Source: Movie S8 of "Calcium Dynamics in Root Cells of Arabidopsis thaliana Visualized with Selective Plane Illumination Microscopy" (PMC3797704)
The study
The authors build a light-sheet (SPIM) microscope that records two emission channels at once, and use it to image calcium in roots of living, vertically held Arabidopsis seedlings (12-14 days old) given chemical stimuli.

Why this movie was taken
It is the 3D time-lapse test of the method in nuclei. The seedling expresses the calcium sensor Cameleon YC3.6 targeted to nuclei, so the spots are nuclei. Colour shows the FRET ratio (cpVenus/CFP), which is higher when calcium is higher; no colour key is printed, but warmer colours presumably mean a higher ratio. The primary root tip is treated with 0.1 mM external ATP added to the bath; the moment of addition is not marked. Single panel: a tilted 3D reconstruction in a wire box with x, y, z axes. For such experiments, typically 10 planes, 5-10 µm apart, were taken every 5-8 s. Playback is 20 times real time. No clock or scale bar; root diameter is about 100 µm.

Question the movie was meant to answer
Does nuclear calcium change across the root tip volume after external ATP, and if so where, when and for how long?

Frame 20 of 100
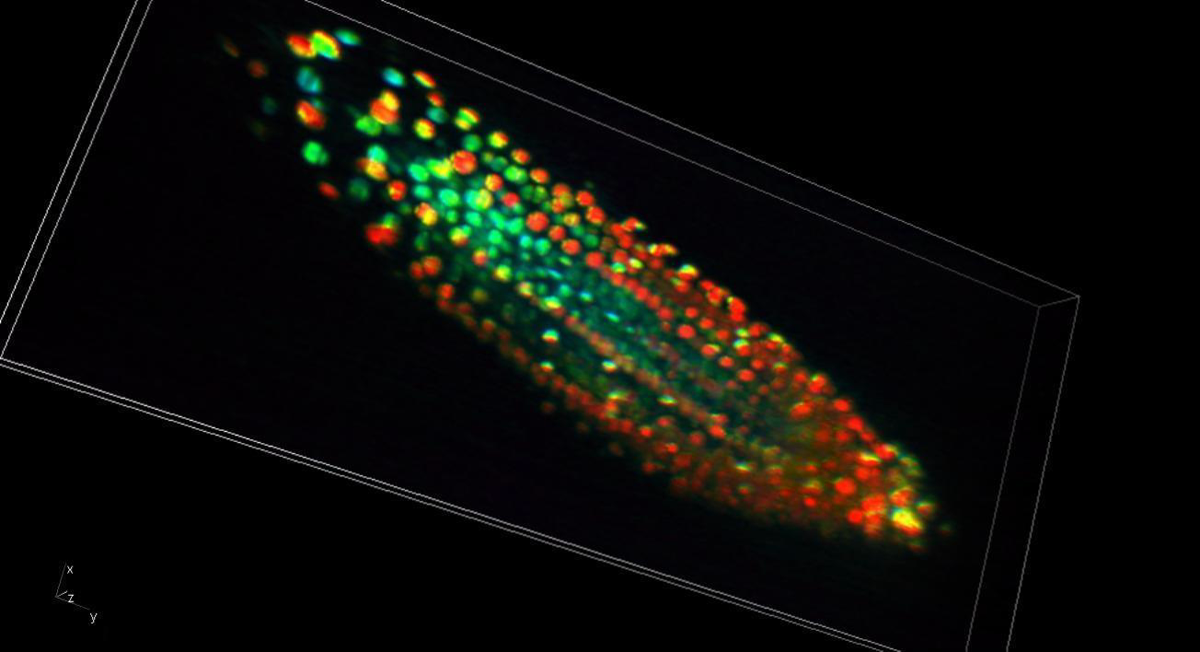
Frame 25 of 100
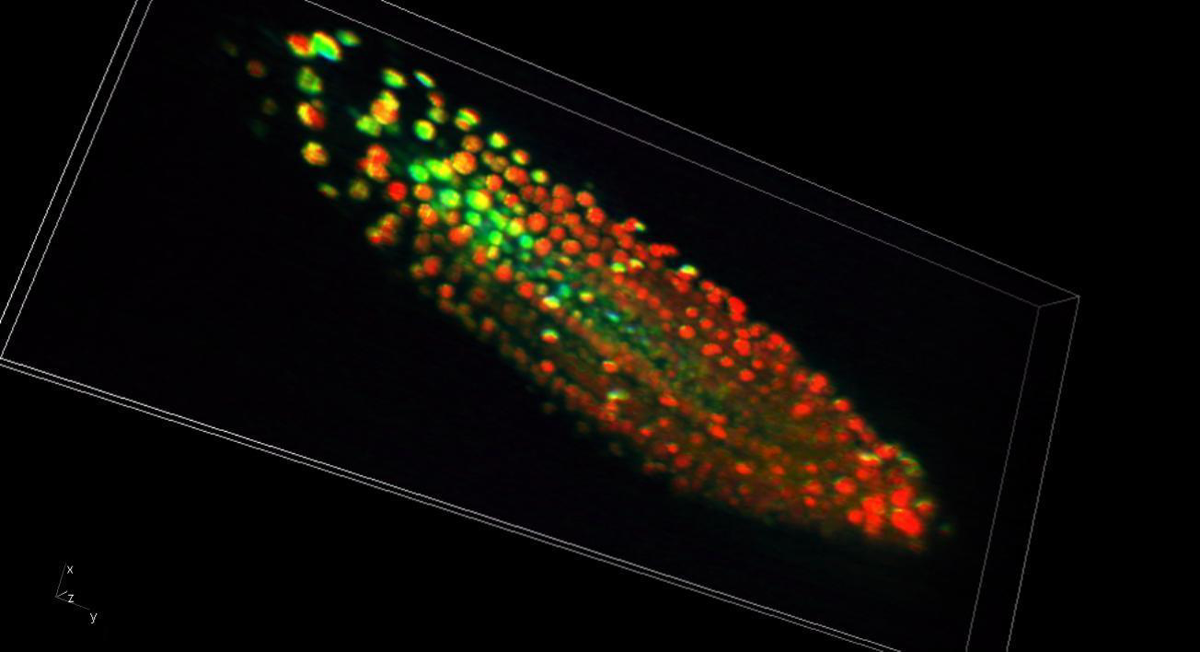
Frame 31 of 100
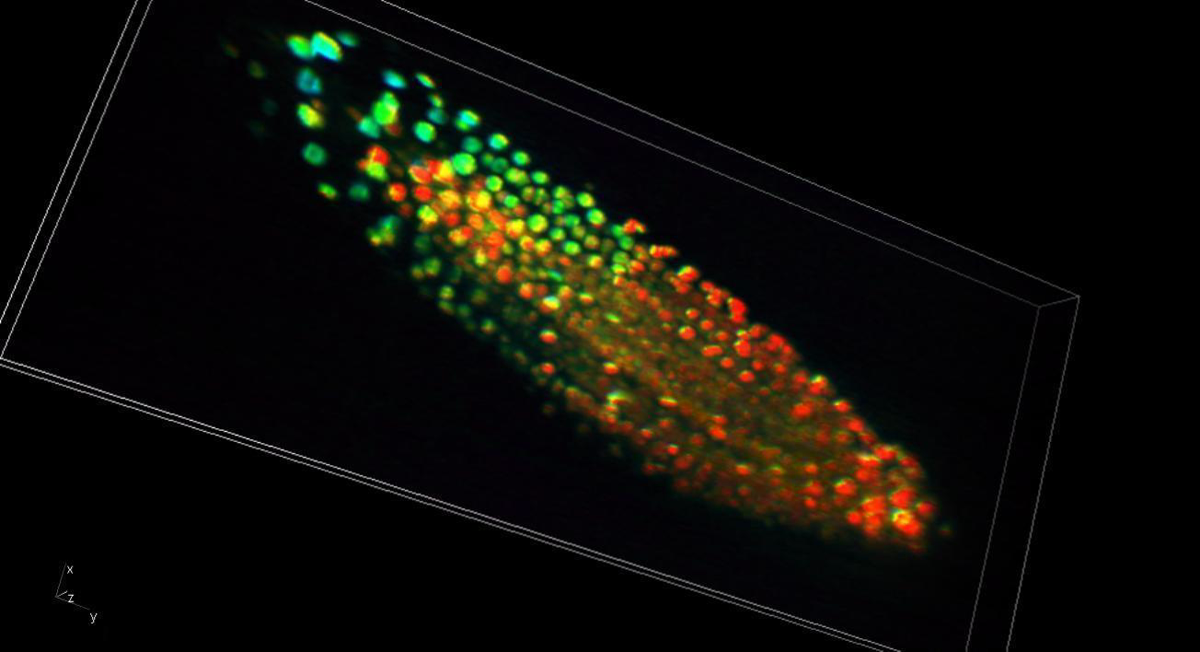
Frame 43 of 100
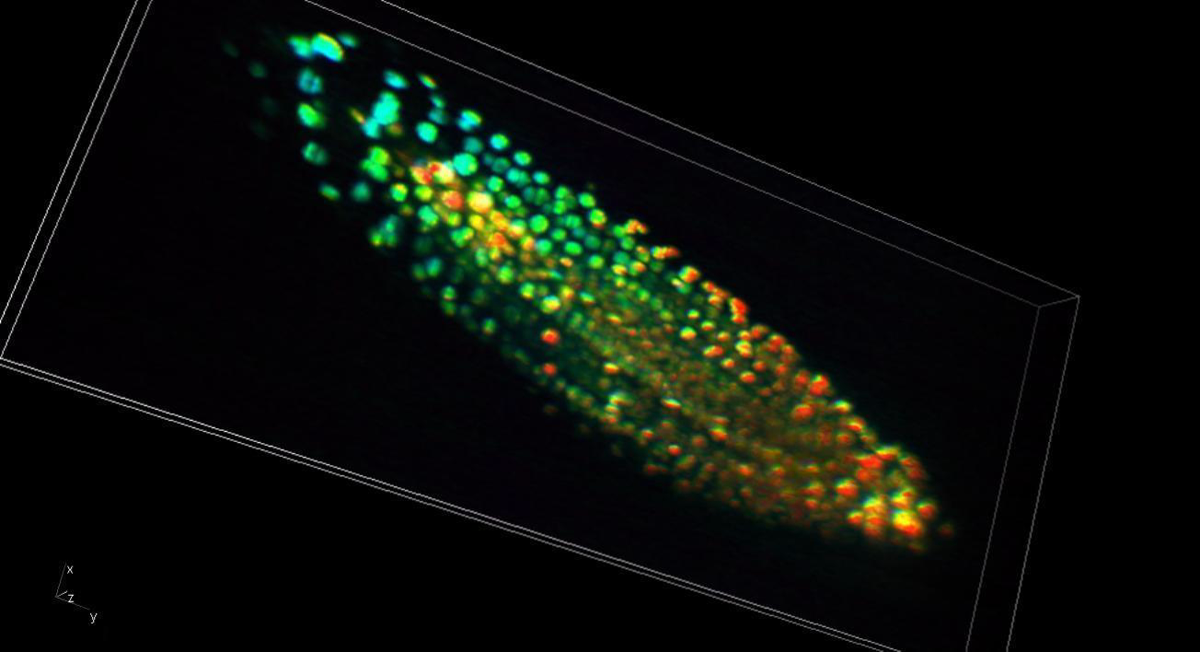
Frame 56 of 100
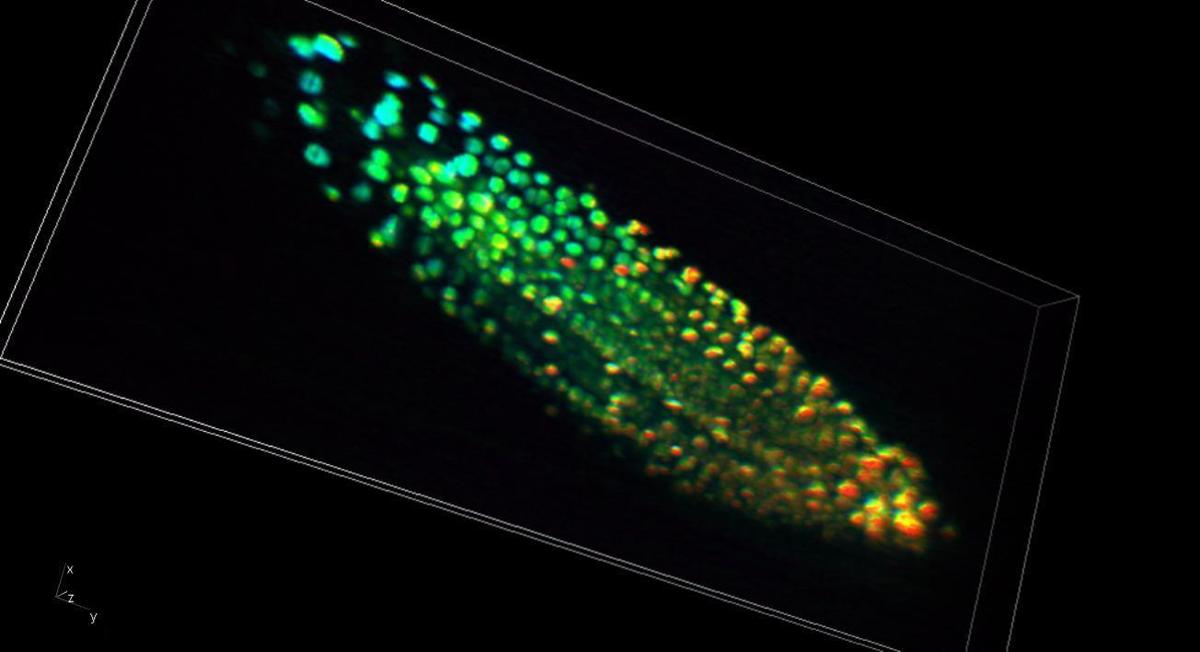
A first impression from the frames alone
The nucleus that spikes repeatedly was a late, incomplete responder to the first ATP wave. Seen: when most neighbouring outer nuclei are fully high (frames 20-23), this nucleus and another in its row stay pale or one-sided. It rises only over about frames 25-40, is fully high at 43-49, dips at 51, is high at 54, low at 56, high at 60 and low again by 63. Inference: late onset and repeated spiking may share a cause, such as slower calcium entry, fuller stores, stronger nuclear or ER release, or a distinct cell type. The notes describe the spikes but not the anomalous onset of the same nucleus. Unsynchronised nuclear oscillations after ATP are known from other work; a link between first-response delay and later oscillation would be more unusual.

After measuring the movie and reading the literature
A late root nucleus flashes again after ATP
In one Arabidopsis root tip given ATP, a single nucleus joined the calcium wave later than nearly all other outer nuclei and then flashed alone at least twice, but most other late nuclei did not flash, so a link between lateness and flashing is not established.

External ATP sends a calcium wave through the root tip. The question was whether one flank nucleus, which spikes later, had also been slow to join that wave, and whether the two go together.

The second part cannot be settled here. The raw channels, the depth of each nucleus and its cell type are not available, and no other movie is long enough. Most laggards stay quiet, and graded lateness does not predict spiking (rho -0.03).

The first part holds. Of 81 bright outer nuclei, 3, including this one, were that late: half-risen at volume 11.4 against a median of 8.6, about 18 s if Fig 5's axis is this recording. The nucleus became fully red at frames 27-29, partly recovered, rose again at 43-49, dipped at 51, and fired alone at 54 and 60. 'Incomplete' is wrong, since its first peak equals its later ones. The 'one-sided' look exists before ATP and is a display or registration feature.

A detector that ignores segmentation found four one-volume flashes after the wave and none in seven volumes before ATP. All four belong to two nuclei: this one and one near 609,395. By eye there is a third, at 616,269. All three were low among high neighbours in the first wave. Among bright outer nuclei, 3 of 10 laggards flashed against 1 of 71 others (p=0.005; 0.03 without the discovery nucleus). But the result moves with the cut-offs: at a stricter laggard limit it is 1 of 6 against 3 of 75 (p=0.27), and without the discovery nucleus many settings exceed 0.05. Three cells in one root are a hint, no more.

The delay may simply reflect depth, as inner nuclei respond late. Fig S1 shows sparse bright nuclei outside the epidermis that look alike, but identity is untested, and the paper says root cap cells respond first. Mechanisms such as slower calcium entry or fuller stores are untested.

The paper reports variable delays among nuclei and spread inwards, but its plots are too short (Fig 3) or too coarse (Fig 5) to show such spikes; Figs S1-S3 do not show them either. The nearest opened work is Leitao and colleagues: isolated nuclear spikes in growing meristems, about 40 s long and once per cell. What remains new is small: brief repeated spikes in one late nucleus after ATP, and an unproven link.

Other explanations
Coincidence and post hoc cut-offs: 0.6 for the link. For: 2-3 flashing nuclei, cut-off dependence, graded rho -0.03. Against: all 3 eye-verified flashers were first-wave laggards.

Depth in projection or slower arrival of ATP: 0.45 as cause of delay, 0.1 as cause of flashes. For: inner nuclei are normally late; the paper describes spread inwards. Against: inner laggards do not flash.

Distinct cell type such as outer lateral root cap: 0.25, untested. For: Fig S1 shows sparse bright high-ratio nuclei outside the epidermis, a similar look. Against: the paper says lateral root cap responds first, and laggards did not cluster along the axis (p=0.62).

Rendering or registration artefact: 0.9 for the one-sided look; 0.05 for the flashes, because neighbours do not change in those volumes. Overlap with neighbours may distort first-wave values of 609,395 and 616,269: 0.25.

Spontaneous nuclear spikes unrelated to ATP: 0.15. None of 7 pre-ATP volumes shows one, but that baseline is short.

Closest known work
Nearest opened: PMC6814746 (Leitao 2019, passages): cell-autonomous nuclear calcium spikes in growing Arabidopsis meristems, about five cells per hour, mean 39.5 s, never multiple per cell. Same: isolated single-nucleus spikes. Differs: no ATP; here about one volume long (<~13 s, inferred) and repeated in one nucleus. Left as new: only the late onset of that nucleus and the possible link.
PMC3797704 (opened, source): delay differs among nuclei; no late spikes.
PMC5835324 (passages): ATP gives cytosolic peak and oscillations (1.94 per min) described as cytoplasmic only, in elongation-zone epidermis.
PMC7503278 (passages): ATP response differs by root cell type; cytosolic.
PMC10286661 (opened, terms matched references only). PMC6943698 not opened (search opening only): ATP waves. Tanaka 2010 seen only as a citation.

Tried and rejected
Measurements against the link: graded deficit versus spike rho -0.03 (p=0.66), bright only 0.11 (p=0.27); half-rise time versus spike rho -0.37, i.e. later nuclei spike less; 22 nuclei late by fraction of rise, 1 spiker, against 3 of 137 others, p=0.45; cut-off sweep often above 0.05. A second laggard rule gave 10 isolated laggards that excluded nucleus 0: 2 of 10 against 5 of 179 spike above 0.15, p=0.046; p=0.018 at 0.12 and 0.075 at 0.10. Permutation p=0.02-0.03 includes nucleus 0.
Ring of laggards at one axial level: p=0.62. Frame-76 candidates (588,256; 416,269; 591,335): no red flash by eye, rejected. Candidates 783,346 (frame 51, not a laggard; counted as the 1 of 71) and 910,470 (49): pass the numerical test but no clear flash by eye, and not found by the free detector. S5: late nuclei have fewer second peaks (rho -0.31), but the record truncates them. S4: only 11 detected nuclei. S9: looked at only; tissue-wide second rise near frame 50.

